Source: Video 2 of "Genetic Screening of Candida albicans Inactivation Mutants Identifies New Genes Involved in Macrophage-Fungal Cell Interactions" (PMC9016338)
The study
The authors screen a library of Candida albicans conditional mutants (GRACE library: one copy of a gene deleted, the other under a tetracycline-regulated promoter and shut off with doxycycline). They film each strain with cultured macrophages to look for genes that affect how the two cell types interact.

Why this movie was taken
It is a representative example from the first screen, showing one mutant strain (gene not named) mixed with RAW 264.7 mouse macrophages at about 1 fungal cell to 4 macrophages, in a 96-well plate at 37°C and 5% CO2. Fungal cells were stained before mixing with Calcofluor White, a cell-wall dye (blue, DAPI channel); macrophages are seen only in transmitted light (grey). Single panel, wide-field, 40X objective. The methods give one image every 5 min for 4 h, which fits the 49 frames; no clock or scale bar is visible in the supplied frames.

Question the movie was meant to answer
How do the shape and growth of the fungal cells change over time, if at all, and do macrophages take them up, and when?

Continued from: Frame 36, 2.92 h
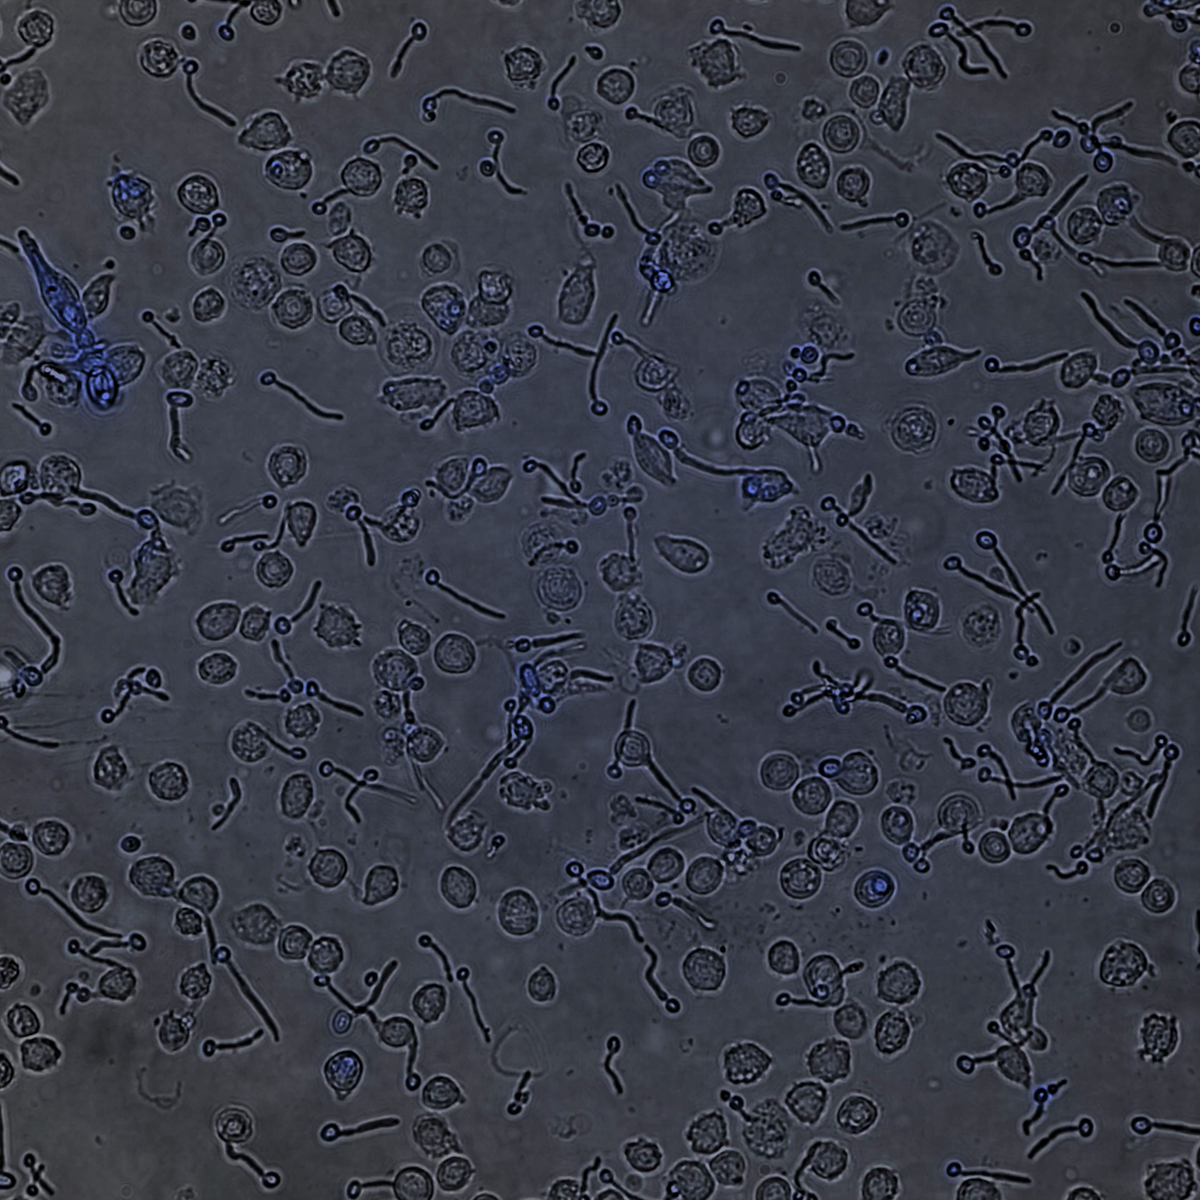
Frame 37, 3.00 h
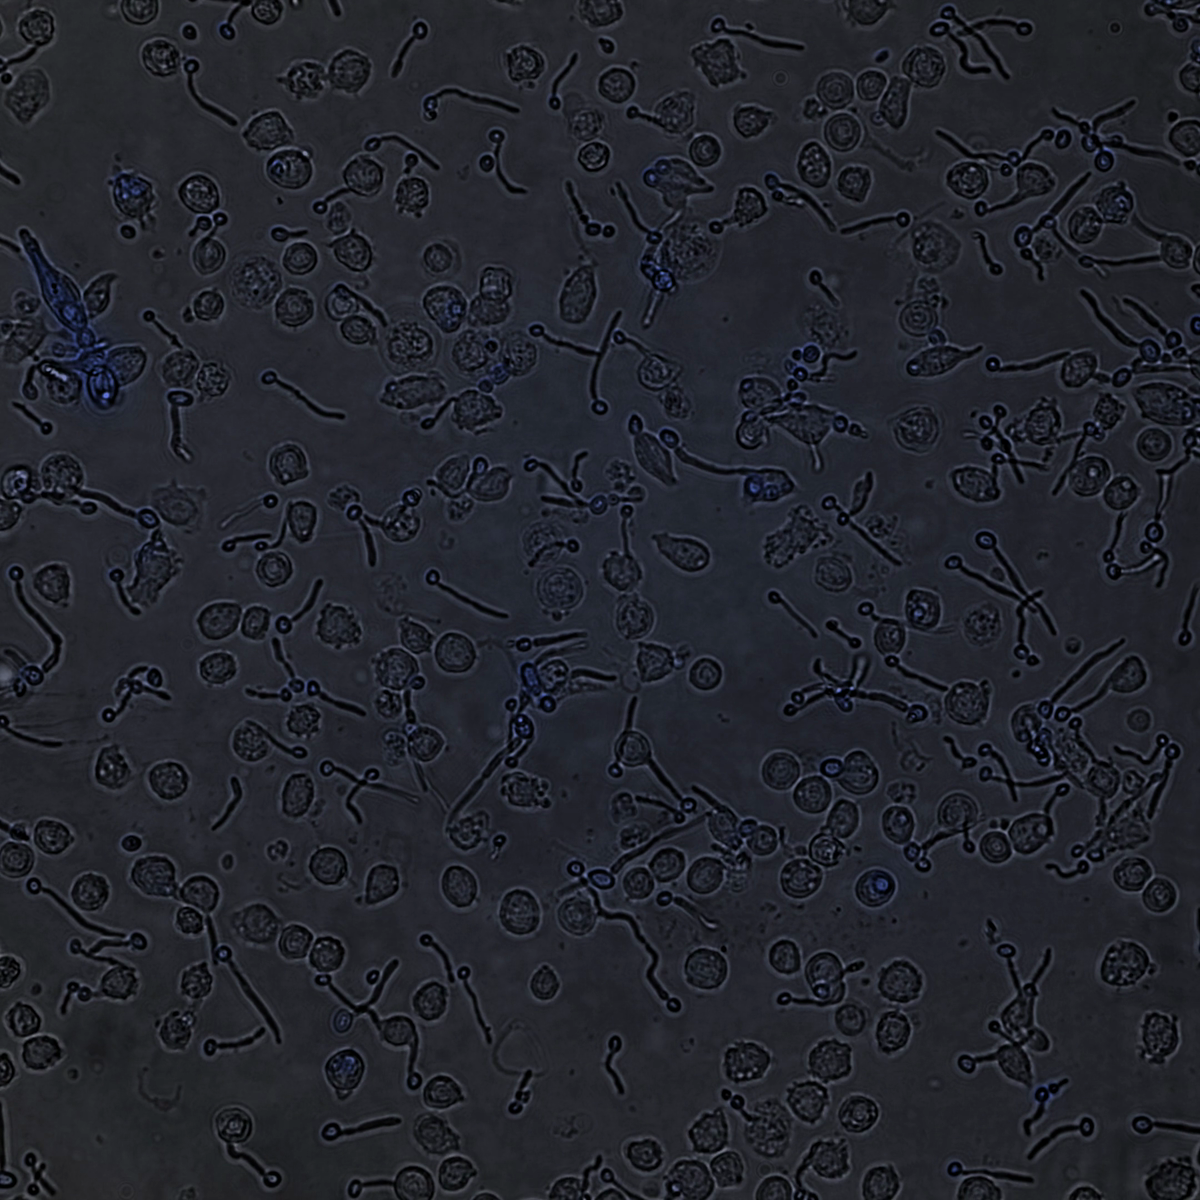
Contact between the partners persists over these five minutes, but the macrophages gain little ground. In the upper left, a round macrophage touching a short-tubed fungal pair becomes slightly pear-shaped and narrows toward that tube, probably by local actin-driven extension. The fungus stays outside, so this is at most an early attempt at uptake. Left of the upper middle, another macrophage, in contact with a tubed cell, roughens its edge without enclosing it, which fits the reversible ruffling seen earlier.

In the upper right, a round macrophage shifts by about its own diameter to join two neighbours while staying round. That suggests a weakly attached cell rolling or drifting rather than crawling.

Several free hyphae may be marginally longer, though the difference is close to the measurement limit. The central spindle remains stalled with its mother outside, and label persists within loaded macrophages. The hypha projecting from the loaded central macrophage stays in place, and no other clearly emerges. The weaker Calcofluor accompanies dimming of the whole image, so it is not label loss.

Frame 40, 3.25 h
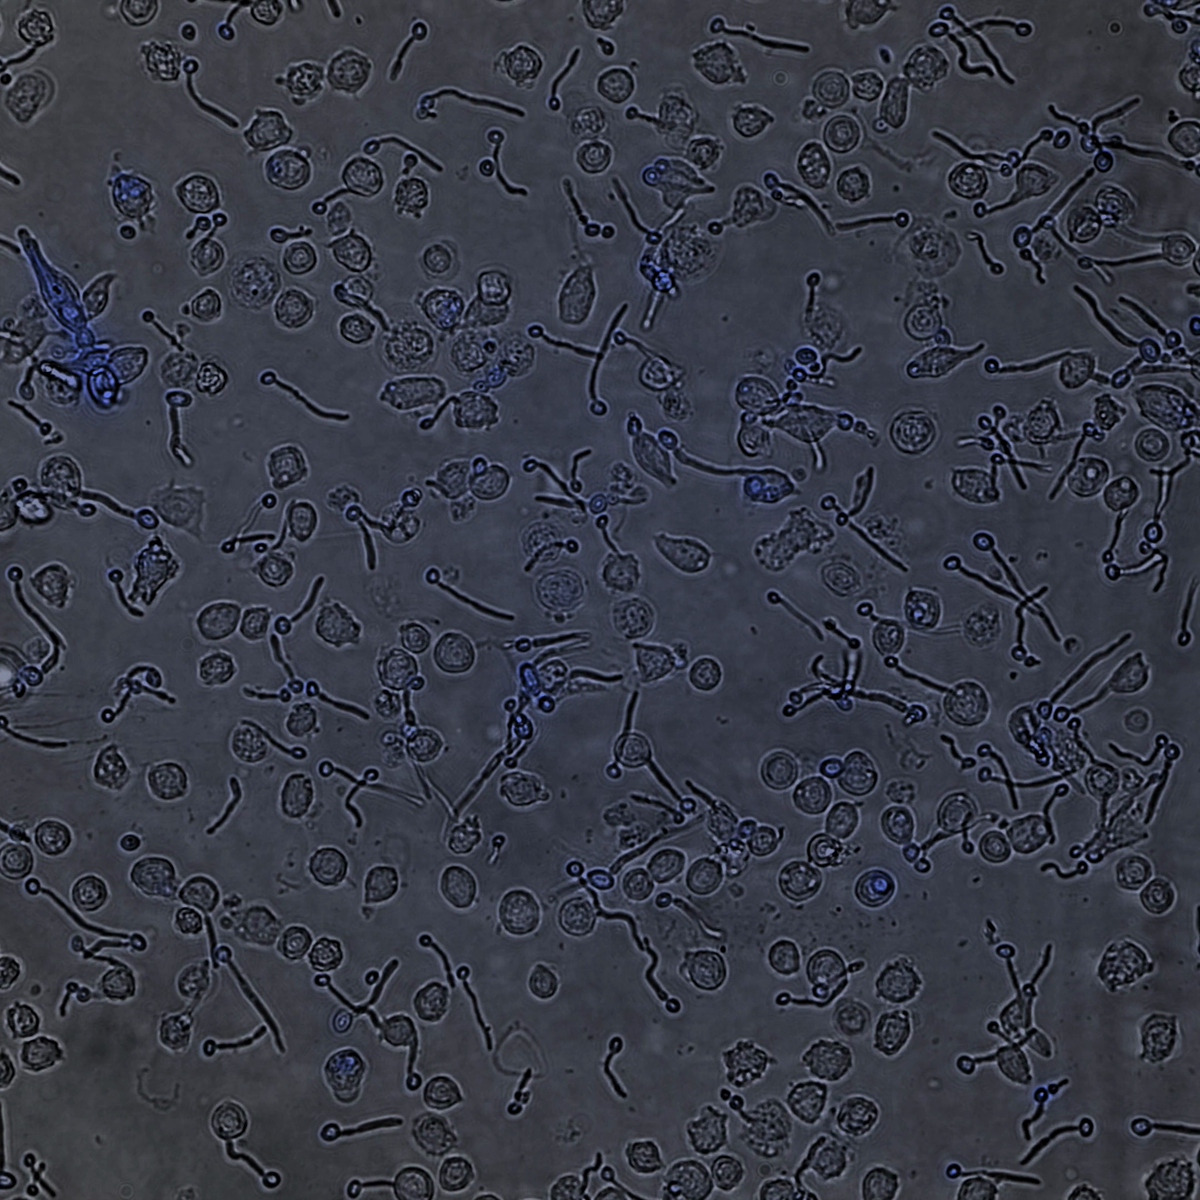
Hyphal tips are still growing: several free tubes, including the isolated one left of centre, reach slightly farther from stationary mother cells than at 3.00 h. Their even width favours continued tip-directed secretion. The hypha projecting from the loaded macrophage at the centre also lengthens, at a rate within the range of the free ones, so passage through that macrophage has not stopped its tip machinery.

Right of centre, in the upper half, a germ tube that was short and oblique now lies straight against a granular macrophage that narrows toward it. This is probably adhesion with local actin-driven extension, since the mother cell remains outside. Left of the upper middle, another macrophage rearranges over a hypha lying along its side and now covers more of its mother-cell end, while the tube projects. Uptake here is partial at most. The central spindle remains stalled.

To the right of the pseudohypha-like chain, one of two neighbouring macrophages progressively shrinks into a compact, refractile, lumpy body. Sustained contraction suggests early death more than the reversible blebbing seen earlier, but no hypha visibly pierces it. Right of centre, the persistently irregular macrophage changes from fine ragged edges to broad lobes, leaving remodelling and damage both possible.

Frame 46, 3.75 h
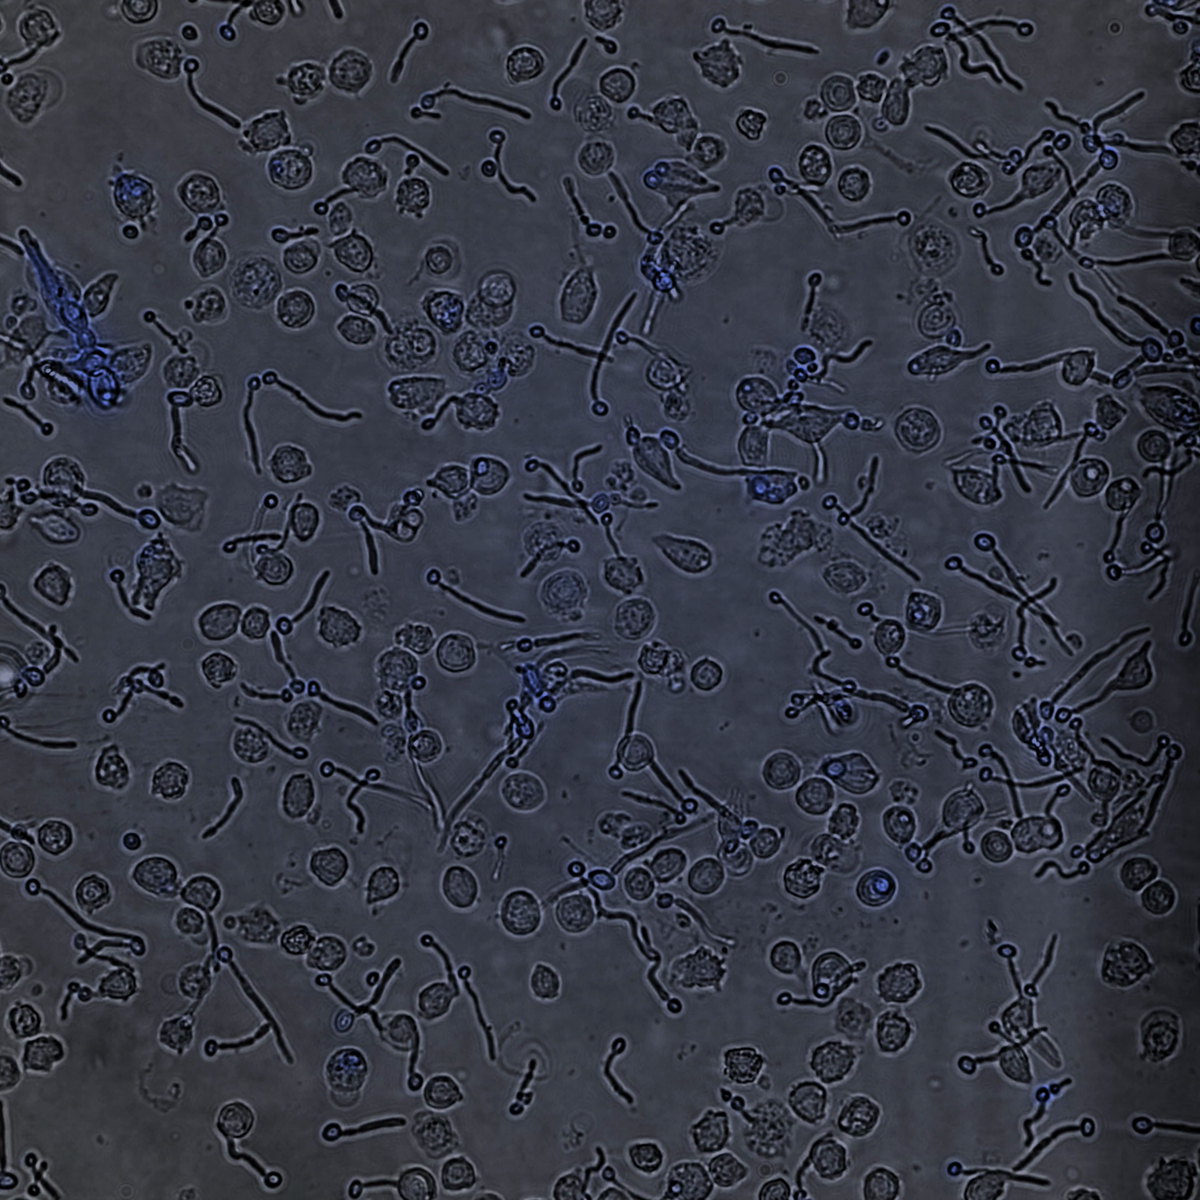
A long-delayed, tip-first engulfment now appears complete. Right of and below centre, the macrophage that covered a germ tube by about 1.00 h has at last advanced around the labelled mother, which lay just outside at 3.50 h. Actin-driven membrane has probably closed over it, though widefield cannot prove sealing. Straight lines run from the mother to a newly pointed far corner of the macrophage, probably the enclosed tube stretching the cell. So a wide mother and a tube can be enclosed together, but only slowly here. In contrast, the central spindle still excludes its mother, which has put out a second, free tube pointing away from the macrophage.

Free hyphae keep lengthening slowly without widening, and so does the hypha projecting from the loaded central macrophage. In the upper right half, the enclosed hypha has drawn its macrophage's tail out further. Near the right edge, a macrophage tapers further along a hyphal tip but encloses little of it.

Below the newly loaded cell, a refractile, lumpy macrophage becomes pale and indistinct, suggesting membrane failure, while its neighbour turns ragged. No hypha visibly pierces either. The compact cell right of the chain remains granular, so early death there is unresolved.

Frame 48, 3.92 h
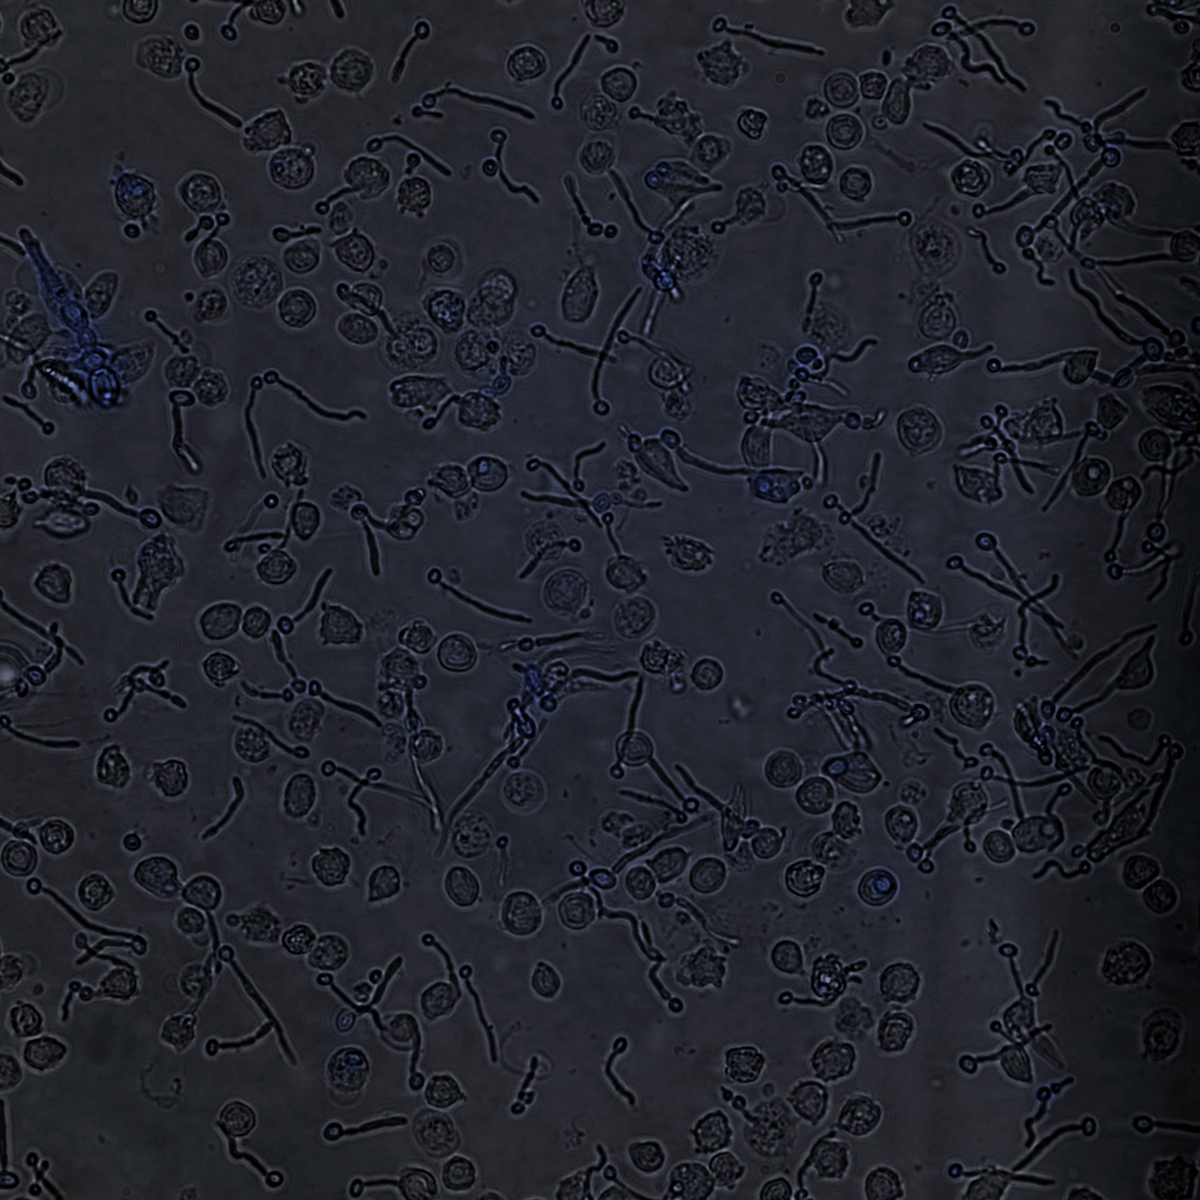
Fungal tips keep growing while several macrophages remodel without gaining more fungus. Free hyphae, including those at the upper edge and just left of centre, extend slightly beyond stationary mother cells within ten minutes, staying narrow, so polarised secretion continues. The hypha projecting from the loaded central macrophage grows too and has almost reached the tip of another hypha.

Just right of centre, a smooth teardrop-shaped macrophage first shortens, then becomes ragged by 3.92 h. Its tail has probably retracted as cortical actomyosin contracted; with no clear fungal contact, *Candida* need not be the trigger. In the lower right, a macrophage on a tubed cell contracts into a compact, ragged body while fungus still projects. This could be strain, failed engulfment or early damage, and earlier reversals argue against calling it death. Above it, the pear-shaped macrophage keeps its neck along a tube as its body roughens.

The recently loaded macrophage still holds its labelled mother at one end, supporting uptake without proving sealing. Tubes from a loosely held cluster swing toward it. No further hypha clearly emerges from a loaded macrophage, and the weaker Calcofluor follows whole-image dimming.

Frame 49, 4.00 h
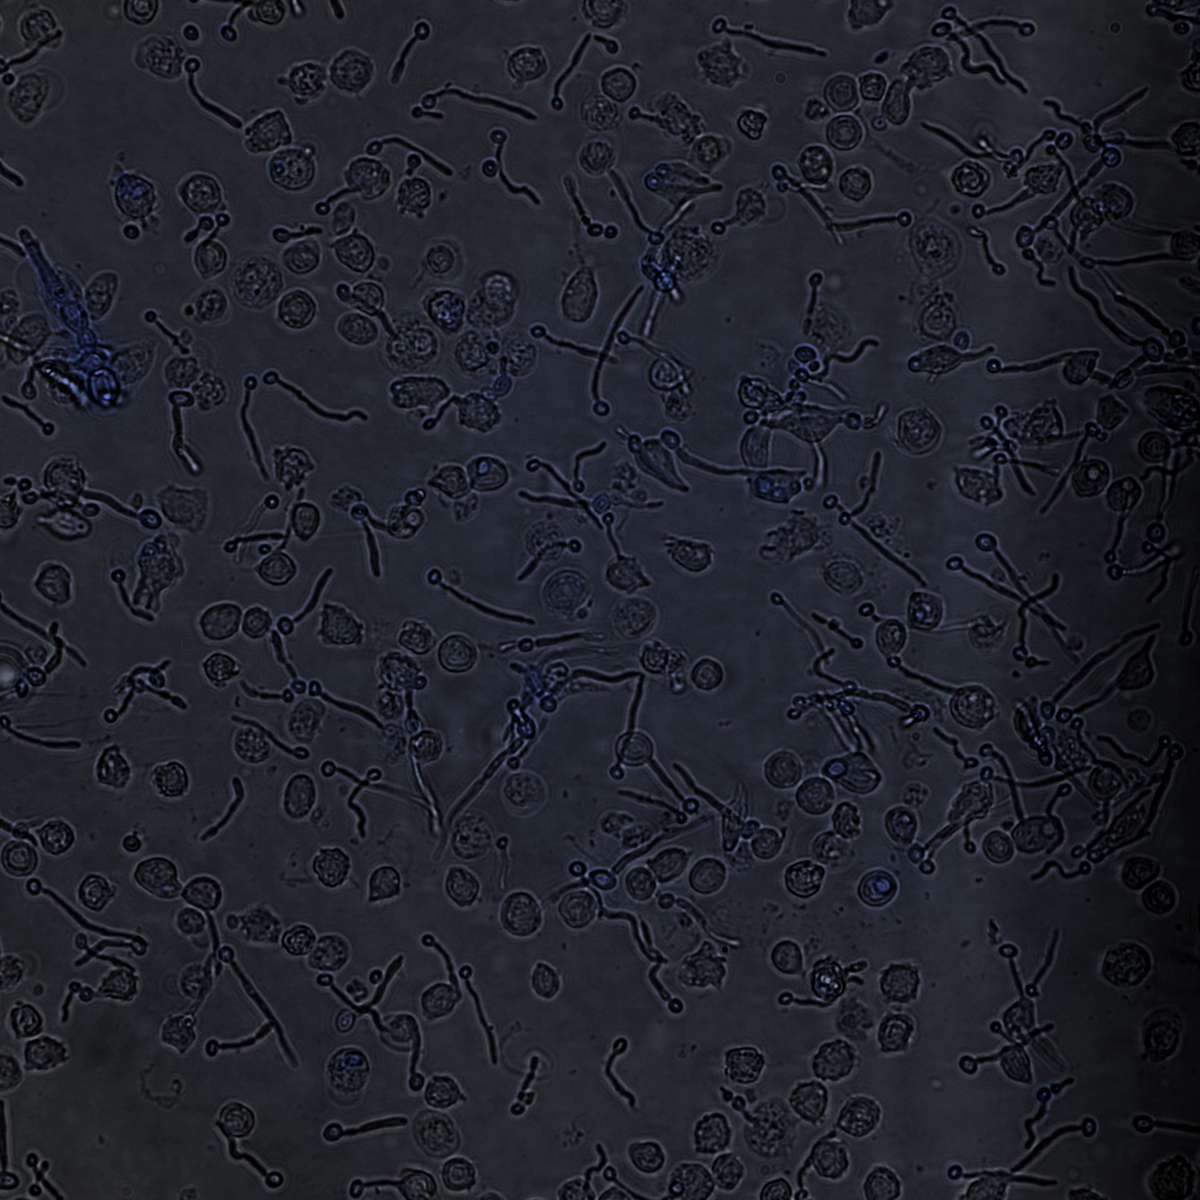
The macrophages are still reshaping as the movie ends, in opposite directions. Just right of centre, the cell that had turned ragged by 3.92 h regains a smoother outline with one blunt, tapered end, so its roughening was reversible cortical remodelling, not early death. In the lower right, the pear-shaped macrophage loses its rounded body and becomes narrow and irregular, its neck still drawn along the germ tube and the mother cells outside. Actomyosin contraction against this adhesion, or early damage, could explain that.

The recently loaded macrophage keeps its labelled mother at one end, and neighbouring tubes now reach its edge without clear enclosure. Free hyphae barely lengthen in five minutes.

Over four hours, this mutant formed and extended hyphae. Macrophages took up compact yeast early and some whole germinated cells later, while other tubes stayed partly engulfed. Hyphae from enclosed fungus stretched at least two macrophages, and one grew out beyond a third, although a broken membrane was not resolved. From this movie alone, neither the growth rate nor the limited uptake can be assigned to the missing gene.

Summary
Each partner responds to the other through its own polarity. *Candida* probably grows by directing vesicles to a tip; the macrophage probably uses receptor-triggered actin to wrap what it touches. Yeast predominated at 0.00 h, beside one pre-existing pseudohypha-like chain. Labelled fungus lay within several macrophages by 0.17-0.42 h, while others gathered along the chain. Narrow extensions appeared by 0.75 h, and most free fungus bore germ tubes by 1.17 h. These lengthened to 4.00 h, many by about half to nearly one macrophage diameter per hour, their newer wall dim in Calcofluor. Uptake then became sparse but did not stop: germinated cells were enclosed around 1.25 h, 1.50 h and 2.00 h, and one begun at the tube near 1.00 h was completed by 3.75 h. Others stalled with mothers outside, and one partial uptake reversed by 2.25 h. Enclosed hyphae stretched macrophages into points or tails, and from 1.75 h one grew out beyond a loaded macrophage. Macrophages ruffled or blebbed, often reversibly; one divided by 0.58 h, and a few may have died.

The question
The movie answers this partly. Fungal shape is clear: yeast (0.00 h) became germ tubes (most free cells by 1.17 h) and longer, narrow hyphae (1.92, 2.92 and 4.00 h). Macrophages probably did take up fungus: label lay within outlines by 0.17-0.42 h and persisted in several to 4.00 h, and whole germinated cells followed, clearest between 1.75 and 2.00 h. Sealed phagosomes are unproven in widefield, unlabelled tubes inside cells could be missed, and late-settling fungus prevents a reliable uptake rate. The paper's unstained wild-type control (Supplementary Video 13) also forms tubes by its 10th to 15th frame, so germination here is not obviously delayed if both used the same interval. That well held more fungus, so no feature can be assigned to the missing gene.

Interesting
1. Tip-first uptake had different outcomes. One macrophage enclosed tube and mother between 1.75 and 2.00 h, another needed from about 1.00 to 3.75 h, and the central spindle never enclosed its mother. In J774.1 macrophages, hyphae longer than 20 µm were engulfed more slowly and yeast-end contact was somewhat faster than hyphal-end contact (PMC3305454). Why the outcomes differ here is uncertain. Image F-actin and a membrane marker in 3D, scoring tube length at contact.

2. A hypha grew beyond the central loaded macrophage from a stub at 1.75 h, by more than one macrophage diameter before 4.00 h, while the macrophage body remained visible. Outgrowth is clear; membrane rupture is not, since a membrane sheath or non-lytic, tip-first expulsion (seen elsewhere, PMC3430864) could look similar. Fungus in some other early-loaded macrophages stayed compact in outline. Use a fluorescent fungus, an outside-only stain and a membrane marker, with and without doxycycline.

3. Some ragged or blebbed macrophages recovered (2.83-2.92 h; 3.92-4.00 h), and one that blebbed at 0.50-0.75 h was reaching along a germ tube by 1.83 h, suggesting cortical remodelling or disturbed division rather than death. The reversal is convincing; fungal involvement is not. Test with a viability dye, myosin inhibition and fungus-free wells.

